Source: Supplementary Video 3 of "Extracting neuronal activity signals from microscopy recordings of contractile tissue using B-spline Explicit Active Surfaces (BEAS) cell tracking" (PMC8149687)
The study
The authors develop software that outlines individual neurons of the enteric nervous system (the neurons within the gut wall) in each frame of calcium imaging recordings of contractile tissue, so that each cell's signal can be read out.

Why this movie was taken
It is an example of the "double contour" version applied to a real recording of overlapping neurons with similar baseline intensity, during stimulation. The type and time of the stimulus are not stated, nor is the species. Grey signal is a GCaMP calcium indicator (brighter when calcium rises; probably GCaMP6f, not stated for this movie), which is kept out of the nucleus. Five cells carry computer-drawn outlines, one colour per cell (cyan, magenta, yellow, blue, green): the inner ring is meant to follow the nucleus edge, the outer ring the cell border. Colours only identify cells. The small cross in the green cell is not explained. Seconds and frame number are printed at the top (frame 250 is 25 sec). No scale bar.

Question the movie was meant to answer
How do the position and brightness of each neuron change over the recording, and how well do the two outlines match each cell?

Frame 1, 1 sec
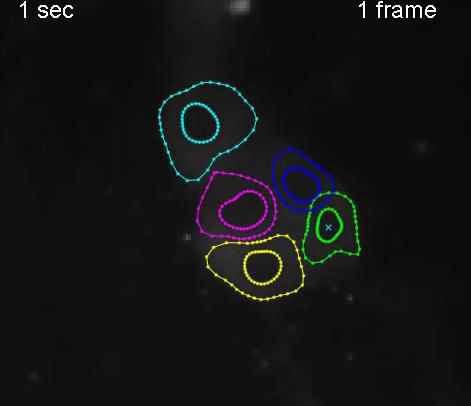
These five outlined cells are enteric neurons packed closely together, probably within one ganglion of the gut wall. In enteric circuits generally, sensory neurons, interneurons and motor neurons exchange fast signals, largely through acetylcholine at nicotinic receptors, and motor neurons excite or relax the smooth muscle. Spikes open voltage-gated calcium channels, and internal stores can add calcium; GCaMP binds it and brightens within a fraction of a second, then dims more slowly as pumps and exchangers clear the calcium. The stimulus should therefore reveal which neurons respond, while any muscle contraction would drag or deform the ganglion and could mimic or hide a calcium change if a cell slid out of its outline.

At this moment the neurons look quiet: their cytoplasm is barely brighter than the surrounding tissue, as expected for low resting calcium, although indicator level and focus also set this baseline. The neuron on the far side of the central cell from the large, more isolated one is slightly brighter in its cytoplasm. Nuclei, which exclude the indicator, are only faintly distinguishable, so the fit of the inner outlines is hard to judge yet. The cross-marked neuron and its neighbour overlap at their edges, where their signals could mix. One frame cannot show movement.

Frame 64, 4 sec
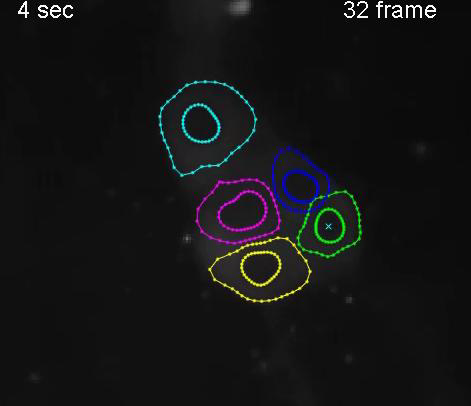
The neurons stay at rest over these three seconds: no cell's cytoplasm brightens beyond frame-to-frame flicker, so none shows a detectable calcium rise. Pumps and exchangers are probably keeping calcium low, with little or no spiking, although isolated spikes could be too small to see in such dim cells. Either the stimulus has not yet acted or it has not yet driven these neurons.

The muscle also appears quiet, since the ganglion and the small bright specks around it hold nearly the same positions, with only slight jitter. The cell borders therefore probably did not really change shape when the outer outlines of the central and cross-marked neurons bulged and retracted within about half a second. More likely, resting cytoplasm differs too little from its surroundings to give the software a firm edge. The inner outlines vary less, so nuclear position is the steadier readout here, while signal near the overlapping borders remains uncertain.

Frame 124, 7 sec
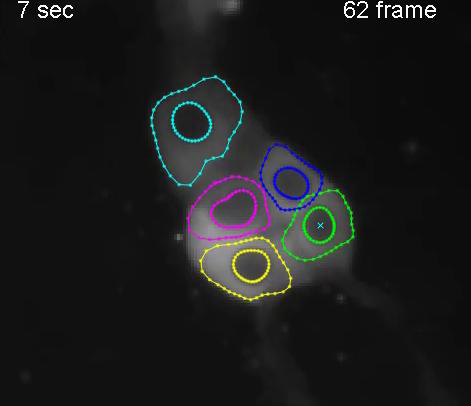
The ganglion switches from rest to near-synchronous activity: it stays quiet until clock 6, then all five neurons show a calcium rise that begins within about a third of a second and steepens by clock 7. The lower neuron, slightly brighter at rest, and the central neuron's neighbouring flank start first and rise most; the large, isolated cell starts last and is weaker. Processes leaving the ganglion brighten too, so calcium is probably entering axons as well as cell bodies. A shared volley along the connecting fibres, exciting neurons directly or through nicotinic synapses, would explain this, and repeated spikes would let calcium outpace clearance.

The tissue also jerks sideways. About a fifth of a second after the first brightening, nuclei and specks together move roughly a quarter of a nuclear diameter in 0.6 seconds, about twice the largest earlier wander over such a time. That delay is short for motor neurons to drive gut muscle, so the stimulus may have moved the tissue or its muscle directly, though a fast nerve-driven contraction remains possible. Motion cannot explain the brightening, because it starts first and the specks stay dim. Nuclei now stand out against brighter cytoplasm, and their inner outlines fit well. The brightest rim lies partly outside the outlines, probably belonging to an untracked or out-of-focus neuron whose light could leak into its neighbours' readings.

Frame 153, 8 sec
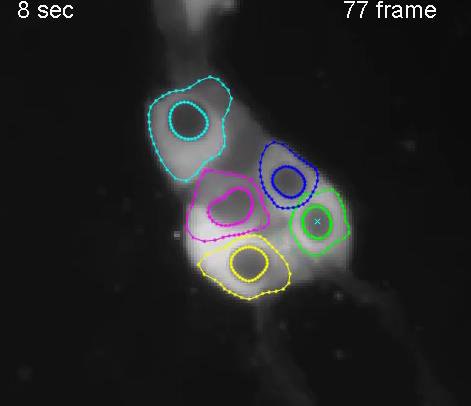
The neurons are still accumulating calcium: cytoplasm brightens steadily in all five over this second and a half, with no cell yet dimming, so firing or store release probably still outpaces clearance. The large, isolated neuron, weak at first, now responds clearly, and the cross-marked neuron forms a bright ring around its nucleus. The fibre tract beyond the large neuron more than doubles its earlier rise, while the processes at the opposite end, which brightened about half a second ahead of it, gain less. The order gives no support to a volley that arrives first along the tract, although glow from the nearby bright cells could advance the processes' rise.

The bright flank stops abruptly inside the central neuron's outline, leaving the rest of its cytoplasm much dimmer, which strengthens the case that another neuron overlaps it and inflates its reading. The cross-marked neuron did not shrink; its outer outline jumps inward off a neighbouring bright strip only in the last tenth of a second, a fitting choice that will change its trace. After the jerk, cells and specks creep slightly farther the same way, so the ganglion shows no clear contraction of its own.

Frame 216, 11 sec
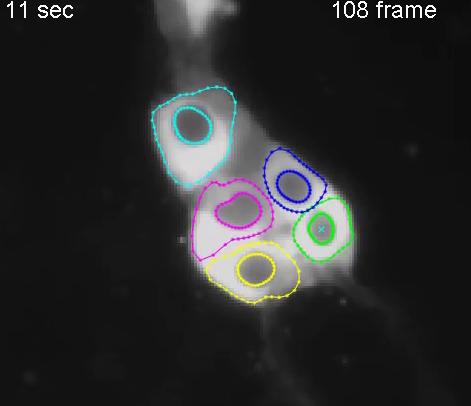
Most of the ganglion is still gaining calcium about five seconds after onset, but the lower neuron is levelling off: its dimmer side stops rising by about clock 10, while its brightest cytoplasm and the flank reach a fixed brightness ceiling soon after the interval begins, so further rises there would be invisible. GCaMP would dim within seconds of a brief volley, so calcium is probably still entering through repeated spikes, being released from stores, or both. The large neuron catches up, with its cytoplasm facing the ganglion now much brighter than the side nearer the fibre tract; thicker cytoplasm or an overlapping cell could explain that polarity. The cross-marked neuron's ring climbs to the same ceiling, while its upper neighbour rises more modestly.

The central neuron's own cytoplasm brightens moderately, but its outer outline now takes in more of the bright flank, so part of any measured jump would be borrowed signal. Nuclei look lighter, probably from cytoplasmic light above and below them. The cross-marked and neighbouring outlines now barely overlap.

The tissue reverses its direction of travel during clock 9, a little over three seconds after onset: cells and specks stop creeping the first way and begin moving back together, their spacing nearly unchanged. The ganglion is therefore carried, by muscle relaxing or contracting elsewhere or by drift. The thin processes hold their brightness.

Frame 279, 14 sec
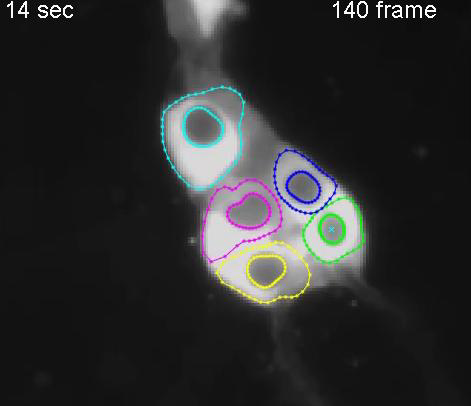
The neurons have moved from rising to sustained calcium: the upper and central neurons, still well below the brightness ceiling, gain only a few percent. Because GCaMP would dim within seconds if calcium were no longer supplied, entry through continued firing, store release or both probably now roughly balances clearance. The lower neuron, the flank, the cross-marked ring and the large neuron's brightest side all sit at one identical level, so the recording or display is clipped there and could hide further change. The large neuron is the main exception to the plateau: its dimmer cytoplasm, nearer the fibre tract, and the tract itself are still brightening slightly.

The ganglion now slides sideways steadily in the reversed direction, together with the tract and surrounding specks, while the spacing of its nuclei changes by less than about two percent. Muscle movement elsewhere or preparation drift could carry it; the ganglion itself is not visibly squeezed. The thin processes keep their brightness, so their axonal calcium also appears sustained.

The outer outlines follow this displacement well. The lower neuron's inner outline becomes more angular, probably following uneven cytoplasmic light rather than nuclear deformation; the central neuron's keeps the indentation it already had.

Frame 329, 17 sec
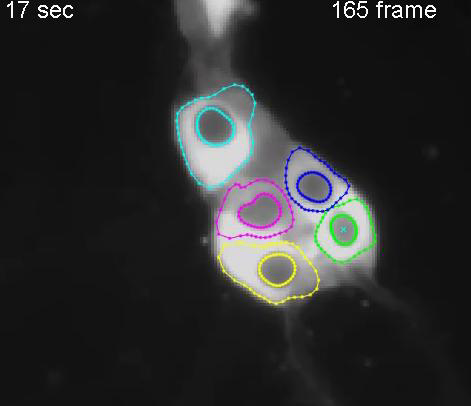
The neurons hold their calcium high about eleven seconds after onset: all five stay bright without a clear rise or decline. Supply from continued spiking, store release or both therefore probably still balances clearance, although saturation could mask changes in the brightest cytoplasm. The central and upper neighbouring neurons remain intermediate in brightness, so their plateaus cannot be explained by saturation alone.

The ganglion keeps sliding in the same direction. The nuclei, tract and outlying specks move by nearly equal amounts, which still favours passive carriage over local squeezing.

The bright flank stays bright, but its outline assignment changes: the central neuron's outer contour retracts as its lower neighbour's expands into the flank. Any resulting fall in one trace and rise in the other would be exchanged signal, not calcium dynamics. The flank could belong to the lower neuron's cytoplasm, as well as to the untracked cell proposed earlier. The lower neuron's inner outline becomes round again, supporting a fitting change rather than nuclear deformation.

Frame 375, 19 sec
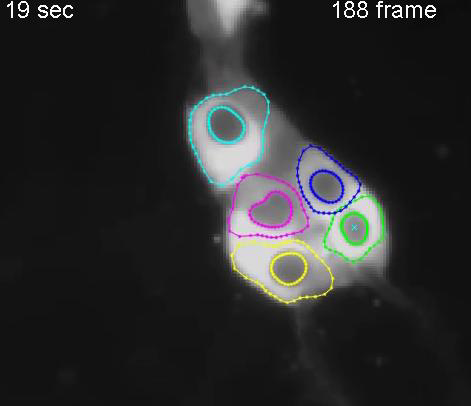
The neurons have probably begun to lose calcium about thirteen seconds after onset. Where cytoplasm is not clipped, in the upper neuron, the central neuron, the dimmer side of the lower neuron and the tract side of the large one, it dims slowly, by roughly four to eight percent of the earlier rise, and the fibre tract dims by about five percent. Clearance would then be starting to exceed supply as firing or store release wanes. Indicator bleaching or a focus change could contribute, but the specks outside show no matching steady fade and the resting neurons did not fade before the response. The cross-marked ring and the lower neuron's brightest side still look unchanged because they sit at the brightness ceiling, so they do not argue against a ganglion-wide decline.

The whole ganglion continues sideways with the specks on both sides at nearly the same pace, so the tissue is still being carried without visible squeezing.

The central neuron probably did not swell: its outer outline loses a notch and spreads into dimmer tissue toward the large neuron, which could falsely lower its average signal. The cross-marked neuron's outer outline lags the movement and leaves a bright rim outside. The notch in the central neuron's inner outline travels with the cell, so it follows a persistent feature, either overlying bright cytoplasm or a truly indented nucleus.

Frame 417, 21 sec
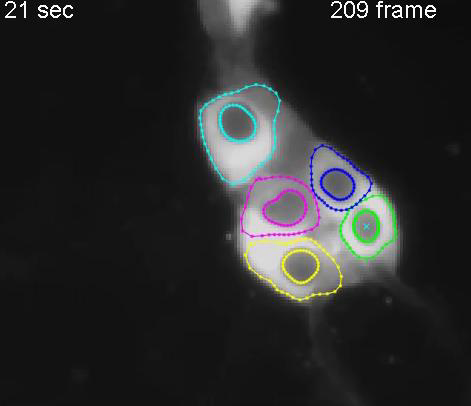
The slow fall in calcium continues about fifteen seconds after onset. The upper neuron and the fibre tract lose about another six percent of their rise, the central neuron somewhat less, and the large neuron's bright side starts to drop below the brightness ceiling that hid its changes. Part of the cross-marked ring begins to leave that ceiling as well, whereas the flank and the lower neuron's brightest side remain pinned to it. Clearance therefore probably exceeds calcium supply across several cells, though only slightly, because most of the rise is still present; continued spiking or store release would explain so gradual a decline.

The ganglion is still carried sideways at a steady pace, and nuclei, tract and specks on both sides move almost equally. That again points to distant muscle pulling or preparation drift, not local squeezing.

The cross-marked neuron's outer outline withdraws from the moderately bright tissue between it and the lower neuron, so its trace should now be less mixed with signal from untracked cells or processes there. The central neuron's notched inner outline persists through the movement, confirming a feature that travels with the tissue, but not distinguishing an indented nucleus from overlying bright cytoplasm.

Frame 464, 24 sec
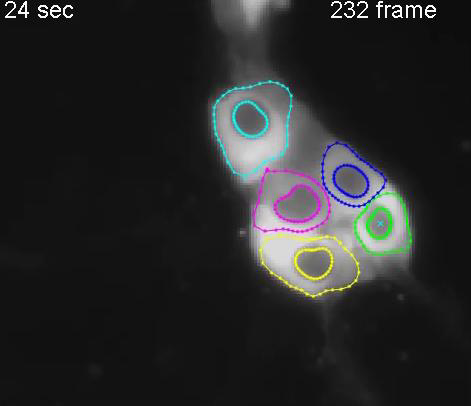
Calcium is now falling visibly in both intermediate and bright neurons about eighteen seconds after onset. The upper neuron declines fastest and keeps about three quarters of its rise; the central neuron, the fibre tract and the large neuron's dimmer side keep about four fifths or more. The large neuron's bright side and the cross-marked ring have both come clearly off the brightness ceiling, the ring falling at least as far as the large cell, so the decline does not single out the large neuron. Much of the flank and of the lower neuron's brightest side is still clipped and cannot be judged. Pumps and exchangers are probably outpacing calcium supply as firing or store release wanes; bleaching or a focus shift could add to the fall, though the specks that remain in view keep most of their brightness.

The tissue still moves as one, now with a slight component toward the tract. Nuclei and specks on both sides shift almost equally, so no local squeezing is evident.

The lower neuron's inner outline flattens and notches only at the end, and the cross-marked neuron's becomes irregular, which suggests weaker fitting rather than nuclear deformation. The lower neuron's outer outline also spreads into dimmer tissue toward the cross-marked cell, so a fall in its averaged trace could be artificial.

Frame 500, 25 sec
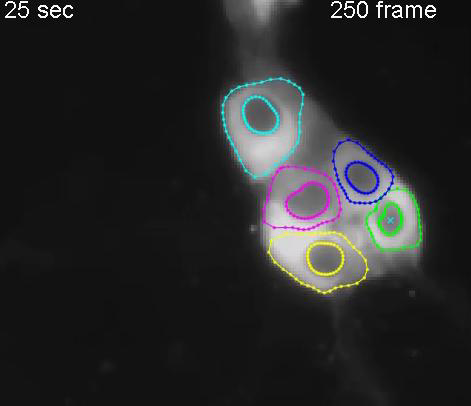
The neurons remain far above their resting calcium nearly twenty seconds after onset, but the slow decline goes on throughout the ganglion. The upper neuron and the fibre tract keep about three quarters of their rise, and the central neuron, the cross-marked ring and the large neuron's dimmer side about five sixths. Much of the flank and the lower neuron's brightest cytoplasm now also slip just below the brightness ceiling, so the cells that looked steadiest were probably declining too once their true level could be seen. Clearance is probably exceeding calcium supply as firing or store release wanes. Bleaching or a small focus shift may add to the fall, and no cell has yet recovered.

The ganglion continues sideways and slightly toward the tract. All five nuclei and the specks on both sides move by nearly the same amount, so distant muscle or preparation drift is probably still carrying the tissue without squeezing it.

The lower neuron's inner outline flips between notched and round within fractions of a second, too fast and reversible for nuclear deformation, which supports the earlier fitting explanation. The cross-marked neuron's inner outline also notches intermittently, whereas the central neuron's indentation persists, marking a real feature of the tissue.

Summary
Enteric neurons in a ganglion share inputs through fibre tracts and synapses. Their spikes admit calcium, which GCaMP reports until pumps and exchangers clear it. Here, five neurons stayed dim until clock 6, then brightened almost together, starting within about a third of a second of each other. The lower neuron and the bright flank beside it led; the large neuron started last but caught up by clock 11. The processes brightened early and the fibre tract about half a second later. Where the signal was not clipped, calcium peaked at about clock 13 to 15 and then fell slowly in several cells. At clock 25 the upper neuron kept about three quarters of its rise and the central and cross-marked neurons about five sixths, so no cell had returned to rest. The brightest cytoplasm sat at a fixed brightness ceiling for much of this time and only appeared constant.

The tissue jerked sideways by about a quarter of a nuclear diameter just after the calcium rise began, reversed at clock 9, and then travelled almost one cell width by the end. The spacing of the nuclei changed by less than about two percent, so the ganglion was carried without visible squeezing. Specks ahead of it lagged those behind by about three percent of their separation, which hints at slight shortening or shear of the surrounding tissue.

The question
Partly answered. Position is clear: all five neurons moved together, and both outlines followed them (clocks 8, 14, 21, 25). Brightness is clear in direction: low at clock 1, rising at 8, high at 14, lower by 21 and lower again at 25 in the unclipped cytoplasm. Amplitudes are less certain: clipping flattens the brightest areas, neighbouring cells overlap, and bleaching or focus may add to the fall, although outside specks stayed nearly constant.

Inner outlines generally fit well once the cytoplasm brightened, apart from brief notches in the lower and cross-marked cells. Outer outlines are weaker. At clock 1 the large neuron's is too wide, and from clock 8 onward the central and lower outlines repeatedly exchange parts of the bright flank. No traces or manual outlines are shown, so accuracy cannot be measured.

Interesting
First, calcium stayed high for nearly twenty seconds, falling by only about a sixth to a quarter from its peak. In mouse cholinergic myenteric neurons GCaMP6f falls by half in about 0.55 seconds after a single shock (PMC8365335), so prolonged firing, store release or slow clearance is likely here. Record voltage alongside unclipped calcium imaging, noting stimulus timing, and block sodium channels or deplete stores.

Second, all five cells responded within a fraction of a second, yet their later courses differed: the upper neuron declined faster than the central one. A common input with cell-specific calcium handling or firing would explain this. The close timing is secure; the differences in decline are less so, because clipping hides the brightest cells. Repeat the stimulus at lower exposure, block nicotinic receptors, then stain for neuron type.

Third, the tissue moved twice: a jerk about a fifth of a second after the calcium rise began, and a longer, reversed travel starting a little over three seconds after it. The jerk is probably too prompt for nerve-driven muscle and may come from the stimulus itself; the later travel could be a muscle response or drift. The order is clear, the causes a guess. Image muscle and neurons together over repeated trials with and without stimulation, then block neural activity or muscle contraction separately.

